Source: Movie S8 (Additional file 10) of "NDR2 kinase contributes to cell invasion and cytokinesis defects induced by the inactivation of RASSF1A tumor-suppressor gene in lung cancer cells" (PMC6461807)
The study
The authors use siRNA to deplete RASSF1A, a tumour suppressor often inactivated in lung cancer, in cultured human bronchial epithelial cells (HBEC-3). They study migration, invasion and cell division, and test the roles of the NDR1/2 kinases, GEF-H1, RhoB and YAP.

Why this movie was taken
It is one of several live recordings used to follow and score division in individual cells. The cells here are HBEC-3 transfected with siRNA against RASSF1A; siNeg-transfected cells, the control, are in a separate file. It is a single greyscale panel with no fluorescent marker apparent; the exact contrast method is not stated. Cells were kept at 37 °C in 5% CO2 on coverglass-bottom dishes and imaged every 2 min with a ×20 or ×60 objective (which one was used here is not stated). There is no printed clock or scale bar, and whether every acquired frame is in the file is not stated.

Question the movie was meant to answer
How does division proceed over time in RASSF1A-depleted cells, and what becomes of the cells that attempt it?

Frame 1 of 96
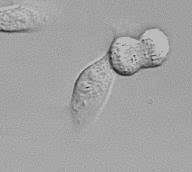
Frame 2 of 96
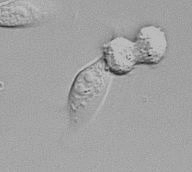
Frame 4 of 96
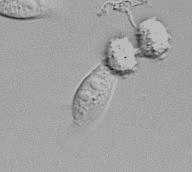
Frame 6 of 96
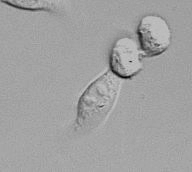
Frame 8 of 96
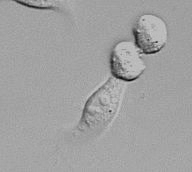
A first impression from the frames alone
The daughter pair rotates persistently in one direction. Frames: the far daughter starts up and to one side of its sister, passes over it by about frame 22, and lies on the opposite side by about frame 36. Judged by eye, this is well over a quarter turn, always in the same sense. Part of the early turn aligns the pair with the neighbour's tail, but the turning continues after both outside links fail at frame 21. It stops once the near daughter has spread. Established: confined epithelial doublets can rotate coherently, driven by their own polarity. Inference: the sisters may be polarised oppositely around their contact. This turning could twist or shelter an uncut bridge and delay its cutting.

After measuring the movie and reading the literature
Sister pair turns in separate bouts
In one filmed pair of newly divided cells, the line joining the sisters turns nearly half a circle the same way overall, but with a clear pause, and after the pause one sister mainly moves past the other rather than both circling; what drives it is untested.

The causes of this turning are untested: there is one pair, no force or polarity signal, and no adequate control. What can be seen is the motion itself.

After dividing, the sisters stay together and their common axis turns by about 155-160 degrees, counter-clockwise on screen, from 18 degrees at frame 1 (fit) to 176-178 degrees by frames 38-44 (hand-read). The first reader was right about sense and, roughly, size; 36 of 44 steps go that way. Stage drift, about 11 pixels vertically, cannot produce it.

But it is not continuous. Between frames 13 and 20 the axis rests, by hand and by fit. A second pause appears only in the fit, which lags on spread cells, and is not claimed.

In the first bout the near sister is attached to a neighbour's lengthening tail. By frames 11-13 axis and tail are collinear, near 61-63 degrees. This suggests tension swinging the pair into line. Some evidence speaks against a simple pull: the near sister does not travel along the tail, and the sisters move oppositely in 7 of 10 three-frame windows, as active rotation would also give.

The second bout begins as the neighbour's tail detaches at about frame 21. The far sister already has ruffles on its upper left, and its right side thins to a thread faintly visible until about frame 25. It moves 44 pixels left, its sister 13. In the third bout it moves on down-left while the near sister spreads. Over frames 20-41 the sisters' motions are opposed in 1 of 19 three-frame windows, 4 of 21 single steps, and 2 of 12 hand-read intervals after frame 20. The exceptions lie mainly at frames 22-25, in the fastest swing.

I therefore favour, at about 60%, alignment to the tail followed by one sister crawling past the other. Coherent rotation from opposed polarity is less likely but not excluded, since rotation plus drift would look similar. The final axis also differs by about 45 degrees from later travel.

A stalk between the sisters is visible around frames 4-8, but its later fate is not, so twisting, sheltering or delayed cutting cannot be judged. One other siRASSF1A pair turned about 30 degrees by eye; the one siNeg pair has about six time points.

No pair rotation was found in the source text, Figs 5-7 or supplement parts read. Persistent rotation of daughter pairs is already described on micropatterns. What remains is a description of one unconfined pair.

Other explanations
Coherent doublet rotation from opposed sister polarity (about 20%): for it, opposed motion in bout 1 (7 of 10 windows) and briefly at frames 22-25; consistent sense in 36 of 44 steps. Against it, frames 20-41 are opposed in only 1 of 19 three-frame windows (4 of 21 single steps; 2 of 12 hand-read intervals after frame 20), and the far sister supplies most tangential motion (41 vs 9 px; 33 vs 1 px). The test does detect opposition in bout 1, but cannot separate no rotation from rotation plus a net drift, so this rival is weakened, not excluded.
Outside pulling throughout (about 15%): for it, tail alignment and the start of bout 2; against it, no visible link after about frame 25 while the hand angle goes from 116 to 176 by frame 38. Thin unseen fibres remain possible.
Stage drift, flow or error (about 5%): drift is translation; fit and hand agree on sense and size.
Twisting, sheltering or delayed cutting of the bridge: untestable. A stalk is seen between the sisters around frames 4-8, but not its fate after they abut.

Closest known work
Nearest, PMC4824460 (opened): daughter pairs on square or circular micropatterns break symmetry and rotate persistently, with stops and reversals. Same: two attached sisters turning after division with a pause. Different: there confined and continuing; here unconfined, about half a turn, then parallel travel. Left as new: only the description of one unconfined siRASSF1A pair. 
PMC9730121 (opened): daughters migrate and pull on the bridge, and high tension delays abscission; no axis turning in passages read. 
PMC9943890 (opened by keyword): unconfined T84 colonies rotate; cites division as inducing or switching collective rotation. 
PMC4686989 (not opened; abstract): model of coherent motion. 
PMC5823655 (not opened; abstract): tension-induced abscission.

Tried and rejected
Watershed split: wrong labels in many frames, not relied on. Speck tracking: a check locked onto cells early, a check template was mis-centred; replaced in a check. My earlier figure of about 5% opposed windows for frames 20-41 depended on a three-frame window (1 of 19); single steps give 4 of 21, and both are now reported. The second pause seen in the fit was dropped because hand readings do not show it. Matched siNeg comparison: cannot be run, about six distinct frames. Perturbation, actin and bridge tests cannot be run on this movie. No significance test: one pair, autocorrelated steps.

